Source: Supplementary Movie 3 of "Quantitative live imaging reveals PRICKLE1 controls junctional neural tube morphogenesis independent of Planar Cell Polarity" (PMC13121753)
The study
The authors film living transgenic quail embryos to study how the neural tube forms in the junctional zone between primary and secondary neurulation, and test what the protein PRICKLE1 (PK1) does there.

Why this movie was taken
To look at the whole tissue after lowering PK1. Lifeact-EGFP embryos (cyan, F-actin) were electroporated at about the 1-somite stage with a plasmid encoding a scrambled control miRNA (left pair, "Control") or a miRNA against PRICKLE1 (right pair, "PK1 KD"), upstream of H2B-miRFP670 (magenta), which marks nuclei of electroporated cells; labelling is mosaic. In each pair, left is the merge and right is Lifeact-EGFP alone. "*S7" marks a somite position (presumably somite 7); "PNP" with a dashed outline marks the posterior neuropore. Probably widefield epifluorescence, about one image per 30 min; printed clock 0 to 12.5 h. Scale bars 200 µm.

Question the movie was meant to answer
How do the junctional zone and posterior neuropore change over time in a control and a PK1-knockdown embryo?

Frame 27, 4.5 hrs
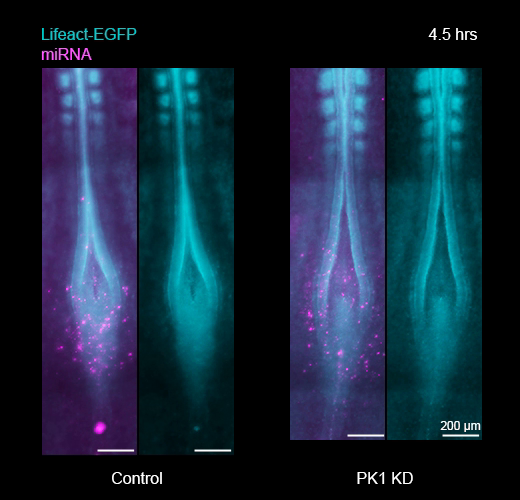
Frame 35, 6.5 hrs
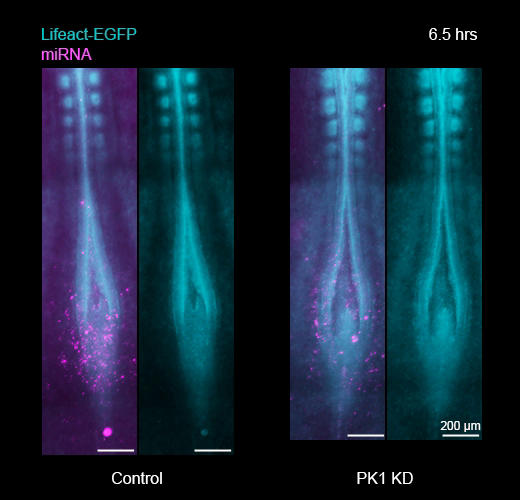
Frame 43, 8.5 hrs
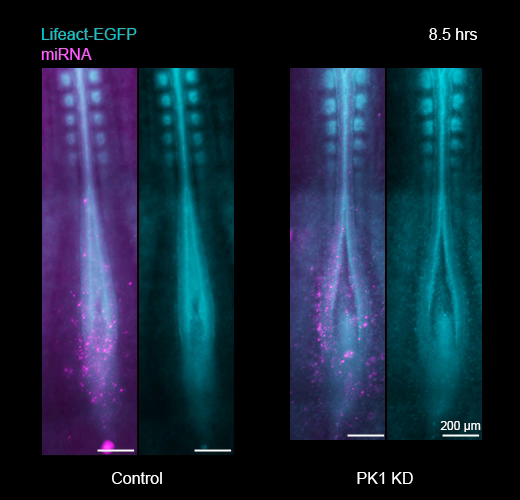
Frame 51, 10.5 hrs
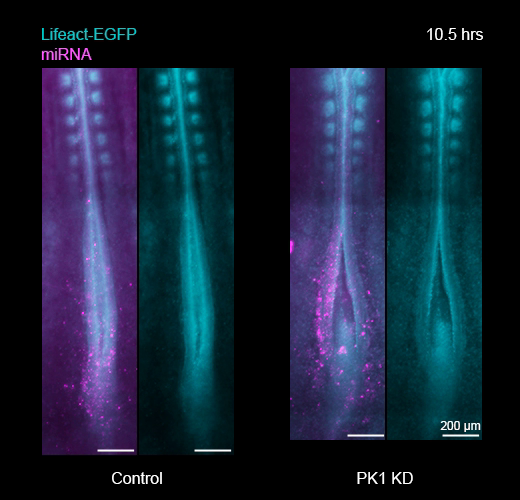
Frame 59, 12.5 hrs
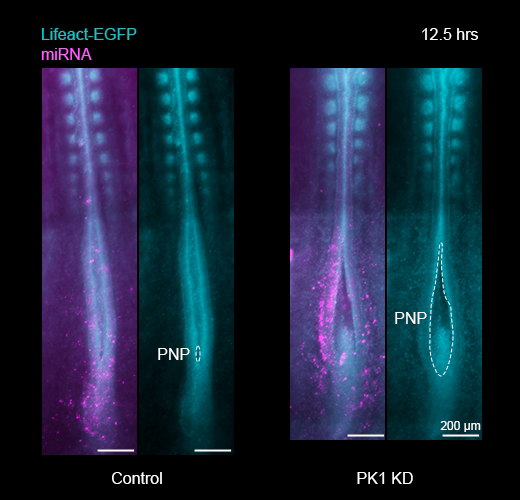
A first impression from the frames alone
The junctional tissue persists as an exposed F-actin-rich plug with a blunt rostral border, and may be domed rather than flat. Seen: from about 6 h a compact Lifeact-rich patch lies between the folds, set off by darker gutters. Its rostral border stays distinct and rounded to 12.5 h, and no trench forms along it, whereas the control's equivalent tissue forms a trench from 9.0 h. Known: work in chick reports ingression in the junctional zone and a need for PRICKLE1. Inference: cells that do not converge, constrict or ingress may pile up into a raised plug that physically keeps the folds apart, so the open neuropore could be partly an obstruction. A projected view cannot tell flat from convex.

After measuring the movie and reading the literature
Midline tissue stays exposed in unclosed neural tube
In the single PRICKLE1-lowered quail embryo filmed at this scale, a bright rounded patch of midline tissue stays exposed between the unclosed neural folds for about eight to nine hours; whether it is raised, and whether it keeps the folds apart, was not tested.

What could not be tested comes first: no movie or figure gives a section or height map of a late knockdown embryo, and nobody removed the patch. Doming and obstruction are therefore untested, and the film holds one knockdown embryo.

The junctional zone is the neural plate behind the node where folding gives way to secondary neurulation. In the control a slit cuts into this bright tissue and the folds close. In the knockdown embryo the first reader saw a compact F-actin-rich patch between the open folds and suggested a raised plug that holds them apart.

The patch is real in 1 of 1 knockdown embryos and absent in 0 of 2 filmed comparison embryos' late stages, that is, neither comparison embryo shows it. It is not saturated and stays 1.5-1.7 times brighter than the left gutter. It emerges from a broad bright area at 2.5-3 h and has a sharp blunt front by 4.5 h, not 6 h. The control has a notch from 0 h, not 9 h.

It does not behave as an obvious obstruction. It narrows from about 84 to 52 µm while the folds beside it approach from about 210 to 131 µm. The 450 µm of trough ahead contains no patch and still narrows. Against this reading, the right fold runs close to the patch, some rows at 10.5 h show no clear right gutter, and the open length plateaus. A wedge is not excluded. Movie S6, at an earlier stage, shows shallower knockdown tracks and no more convex a surface than control. Convex sections occur in the paper's controls too. Few patch pixels carry the plasmid label, so its cells are not shown to be knocked down.

The source paper offers a sufficient ordinary account: PRICKLE1 loss blocks convergence, constriction and medial ingression. A rounded midline mass is present in a wild-type 9-somite embryo; left uncovered, it would look like this. Fig. 1k displays the patch inside the outlined neuropore, and Fig. 5p shows a comparable mass after another block of ingression. The passages read do not name it or discuss obstruction.

In mouse, tissue bulging at an unclosed posterior neuropore is recorded after FGF inhibition and, as cited there, Vangl2 deletion, so a proven dome would be a case of a known kind. Blocking medial actomyosin alone already reduces lateral convergence, which explains wide folds without a plug. Sections at 9-12 h and a slit through the patch would settle it.

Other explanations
1. Domed plug that props the folds open (about 8 %). FOR: folds are widest beside the patch; right fold lies close to it, with no clear right gutter in some rows at 10.5 h; the open length plateaus late. AGAINST: the left gutter stays open, the patch narrows and the folds still approach; Movie S6 knockdown tracks are shallower and no more convex (medial rise roughly 5-10 against 6-17 µm; vertical spread roughly 27 against 52 µm), one embryo each, labelled cells only, earlier stage; blocking actomyosin in medial cells alone reduces lateral convergence (Fig. 5u,v), enough for wide folds without a block.
2. Doming without a causal role (about 25 %). FOR: FGF-inhibited and SLUG-depleted tissue is convex in section. AGAINST as specific: DMSO and control-morpholino sections are convex too, DMSO more so (Fig. 5d,h).
3. Optical effect as main cause of the brightness (about 15 %). Widefield stack, dorsal side down; a deeper, out-of-focus floor would raise contrast, but would not readily make the rounded edge.
4. Developmental delay as part of it (about 30 %, may coexist). Closure lags rostrally, and wild-type tissue can show a rounded mass at 9 somites. AGAINST as sole cause: it remains at 12.5 h, and the paper shows an open neuropore at 17 somites.
Numbers overlap because 2 and 4 can accompany the best explanation.

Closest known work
PMC13121753 (source, opened): same tissue and probably same embryo; failed ingression is its own conclusion; patch visible but not named, curvature and obstruction not tested.
PMC10617625 (nearest other paper, opened at passages): after pan-FGFR inhibition in mouse, abnormal neuroepithelium protrudes out of the posterior neuropore; it also cites a caudal tissue 'bulge' with conditional Vangl2 deletion (Galea 2018, not opened). Same: caudal tissue excess at an unclosed neuropore. Differs: mouse, other genes, protrusion actually seen, no PRICKLE1.
PMC6633395 (abstract opening only): Rho-kinase inhibition in mouse widens the neuropore through less apical constriction, without raised opposing tension.
Dady 2014 (chick PRICKLE1) was not returned by the search and not read.
LEFT AS NEW: only the untested idea that the patch is raised and obstructs closure after PRICKLE1 knockdown.

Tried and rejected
Patch/floor ratio as patch growth: rejected, denominator near background. Border detection before 3 h and width at frame 59: mis-detections. Repeat elsewhere: no other movie has a late whole-tissue knockdown view. S6 track envelopes as a height proxy: weak (labelled nuclei, 7-9 somites, one embryo each). Saturation as the cause of the patch: excluded. Two-sided clearance as proof of no contact: rejected, since the right gutter is weak.

